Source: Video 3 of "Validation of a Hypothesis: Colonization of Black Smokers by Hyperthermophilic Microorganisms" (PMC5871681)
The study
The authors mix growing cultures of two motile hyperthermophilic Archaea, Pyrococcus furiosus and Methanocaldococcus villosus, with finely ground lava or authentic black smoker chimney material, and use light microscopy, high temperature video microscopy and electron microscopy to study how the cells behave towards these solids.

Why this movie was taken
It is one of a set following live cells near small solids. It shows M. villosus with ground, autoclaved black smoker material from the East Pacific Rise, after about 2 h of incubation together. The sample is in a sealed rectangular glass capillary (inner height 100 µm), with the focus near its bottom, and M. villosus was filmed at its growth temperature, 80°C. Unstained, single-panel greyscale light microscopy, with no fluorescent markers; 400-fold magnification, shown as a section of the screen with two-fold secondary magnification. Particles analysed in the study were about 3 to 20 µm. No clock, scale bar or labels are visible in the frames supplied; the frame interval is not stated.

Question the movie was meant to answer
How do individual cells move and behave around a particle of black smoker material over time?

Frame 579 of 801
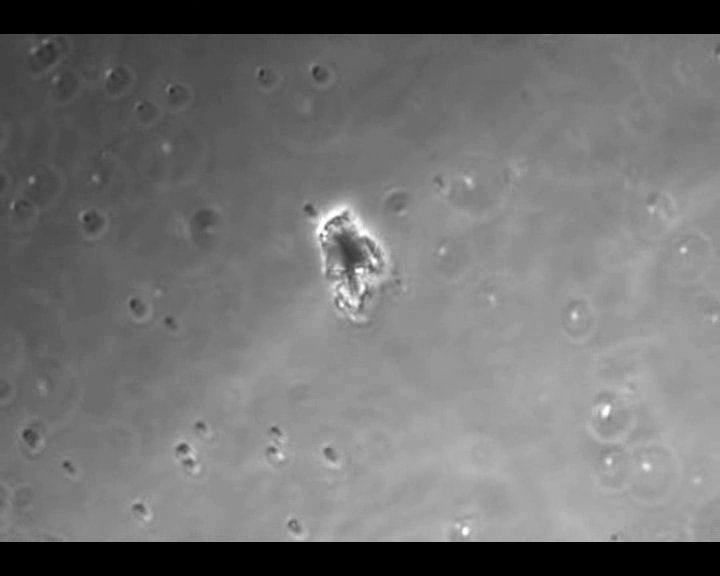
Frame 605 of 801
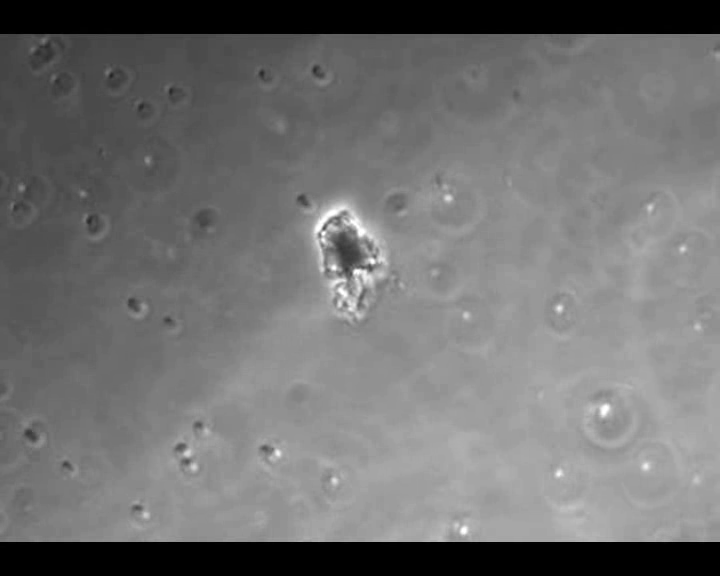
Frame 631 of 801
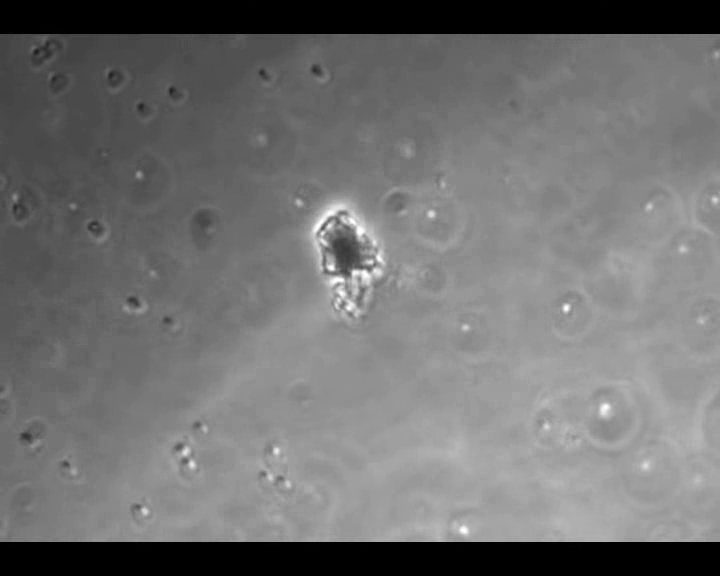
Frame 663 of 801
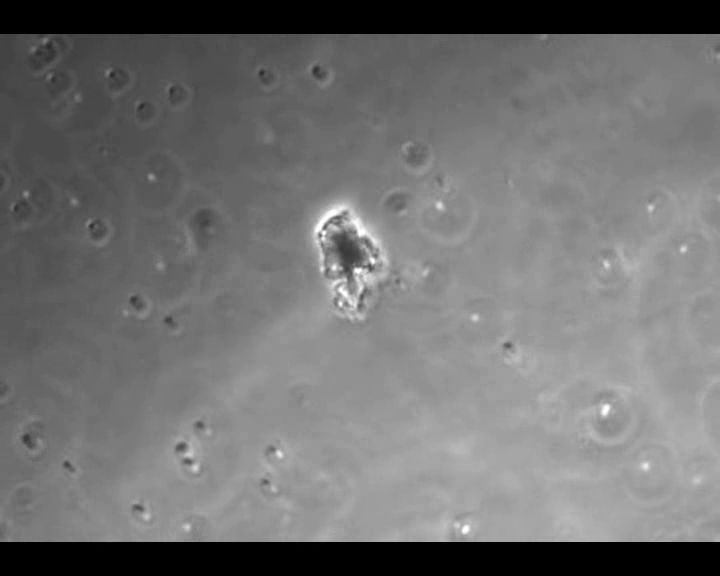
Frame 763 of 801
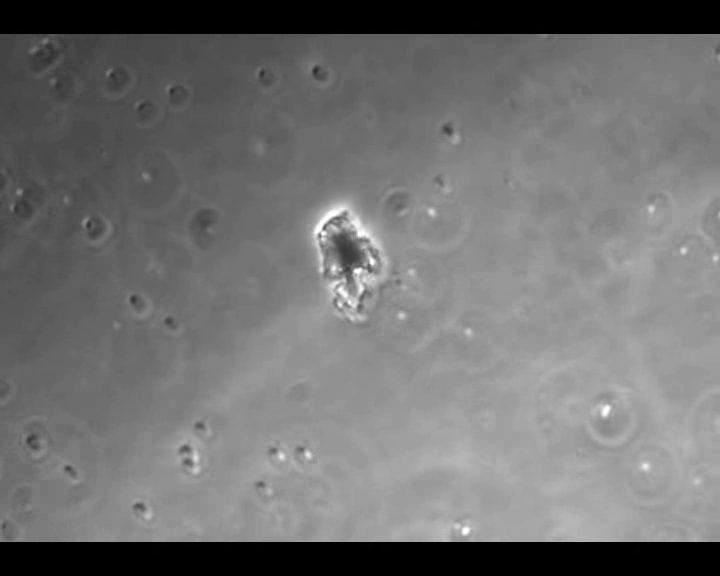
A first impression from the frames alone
Suspended cells travel, halt and resume together in an almost rigid formation. Seen: three bright-centred cells drift obliquely toward the near side at frames 526-605. Two of them keep nearly the same spacing and bearing from about 572 to 801, while drifting, nearly halting (about 631-755) and drifting again. By eye their separation varies by roughly half a cell diameter, and cells fixed to the glass do not move with them. The notes describe the current but not this fixed formation. Inference: these cells are carried passively, so part of the free population is not swimming. Established physics: independent micron-sized bodies in water at 80°C diffuse quickly. If the movie runs at ordinary video rate, a spacing this stable is hard to explain for freely suspended cells. Either the frame rate is high, so the swimmers are much faster than they look, or the cells share something that moves as a unit, such as an invisible matrix, film or filament network. Relative jitter could act as an internal clock for a movie without one.

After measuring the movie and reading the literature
Cells drift together because the water moves
Two floating cells that seem to travel and stop as a rigid pair share their stop-and-go drift with cells on the other side of the rock, while their spacing wanders randomly, so a slow water current explains them without a hidden link.

No bead, dead-cell or stained control exists, so flow as the cause is inferred; the shared motion is measured.

The first reader saw bright-centred, out-of-focus Methanocaldococcus villosus cells right of the rock moving, stopping and moving again together, spaced so steadily that a hidden link or a very high frame rate seemed necessary.

The joint travel is real. Two cells about 120 px apart drift down-left at 1.1-1.3 px/frame, stand still during frames 631-755, then resume. Stuck objects stay put.

The pair is not special. During 525-605, 8 of 13 jittering tracks drift the same way, on both sides of the rock. All six that can be followed through the halt stop; four of the six resume, two of them left of the rock. The upper cell correlates 0.93 with a cell 299 px away and 0.90 with its supposed partner. Of 28 simultaneous pairs, three hold formation better, one of them 365 px apart across the rock.

Nor is the formation rigid. Relative MSD rises from 5 to 155 px2 over 40 lags, while 346 pairs of stuck tracks level off at 4. Across-flow relative diffusion is ordinary among 45 mobile pairs. Independent random walkers look this steady in 6-27% of runs, depending on the measure.

Several results do not fit neatly. Five of 13 tracks did not drift; four look tethered, one does not. Two of six did not restart. Speeds differ threefold, perhaps from height above the glass, which I could not measure. The pair is steadier than all 30 moving pairs of Movie 4, where flow is faster and less even. Residual jitter correlates at about 0.3, no more for the near pair than across the rock. Diffusion also looks low: 0.09-0.36 um2/s at an assumed 25 fps and 0.10-0.20 um pixels, against 0.97 for a bare sphere. Drag from walls and archaella, or an unrecorded frame rate, could explain this; neither was tested, and the jitter cannot serve as a clock.

Shared-direction drift recurs in Movie 4, where the paper names an evaporation current, and in Movie 2 (48 of 304 tracks), but not Movie 1 (1 of 142). Why Movie 3 flows is unknown; a leak or heating is possible. All three figures and the text read do not mention it. Thermal drift carrying suspended cells at 60-84 C is described in PMC9069135. The finding is ordinary: a caution that some free cells in Movie 3 appear carried by flow.

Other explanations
1. Invisible matrix, film or filament network holding the pair (about 3%). For: small separation SD, steadier than Movie 4 pairs, MSD below linear at lag 40 (chance 27%). Against: relative MSD grows 30-fold where rigid stuck pairs plateau at about 4 px2; a pair 365 px apart is steadier. Direct test (matrix or DNA stain) cannot be run.
2. High true frame rate (about 30% as a side factor; does not compete with flow). At an assumed 25 fps and 0.10-0.20 um pixels, D is 0.09-0.36 um2/s against 0.97 for a bare 1.5 um sphere at 80 C. Rate and scale are not stated; wall and archaellum drag would also lower D (untested). This remains unexplained for the mobile cells generally.
3. Stage or focus drift (under 1%): stuck tracks are stationary.
4. Coordinated swimming (about 3%): not excluded directly, but shared pauses on both sides of the rock and ordinary relative diffusion favour flow.
5. Identity swaps (under 2%): tracks are continuous.

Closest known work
Nearest: PMC9069135 (opened), Bacillus subtilis in a heated holographic microscope. Same: at 60-84 C suspended non-motile cells are carried by thermal drift and convection, recognised as bulk flow; Brownian motion follows Stokes-Einstein at lower temperatures and could not be evaluated above 44 C. Differs: bacterium, other chamber, no pair spacing. Left as new: only that Movie 3 of this paper contains such a drift, not a new phenomenon.
PMC5871681 (source, opened): evaporation current in the same kind of capillary, Movie 4.
PMC3709152 (opened): M. villosus is heavily flagellated, 1-2 um, close to 500 body lengths/s.
PMC12423643 (opened): Brownian motion strongly affects slow archaeal tracks.
PMC7864955 (abstract opening only): particle tracking in biofilm polymer, the kind of test a matrix claim needs.

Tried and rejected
Stage drift: rejected with 21 stuck tracks. Stage jitter as source of residual correlation: partialling out left 0.26-0.32. Rigid link: rejected against 346 stuck pairs. Ring radius as depth: mostly hit the search limit, discarded. Core brightness of A and C correlated 0.56, which goes against independent depth; shared background may cause it, untested. First Movie 4 pair correlation (median -0.01 over 663 pairs) mixed stuck and moving tracks and does not show shared motion. Relative jitter as a clock: impossible without scale and hydrodynamic radius. Whole-frame repeats: none among kept frames. Movies 1 and 2: only the first 300 kept frames tracked, no stuck-object check.

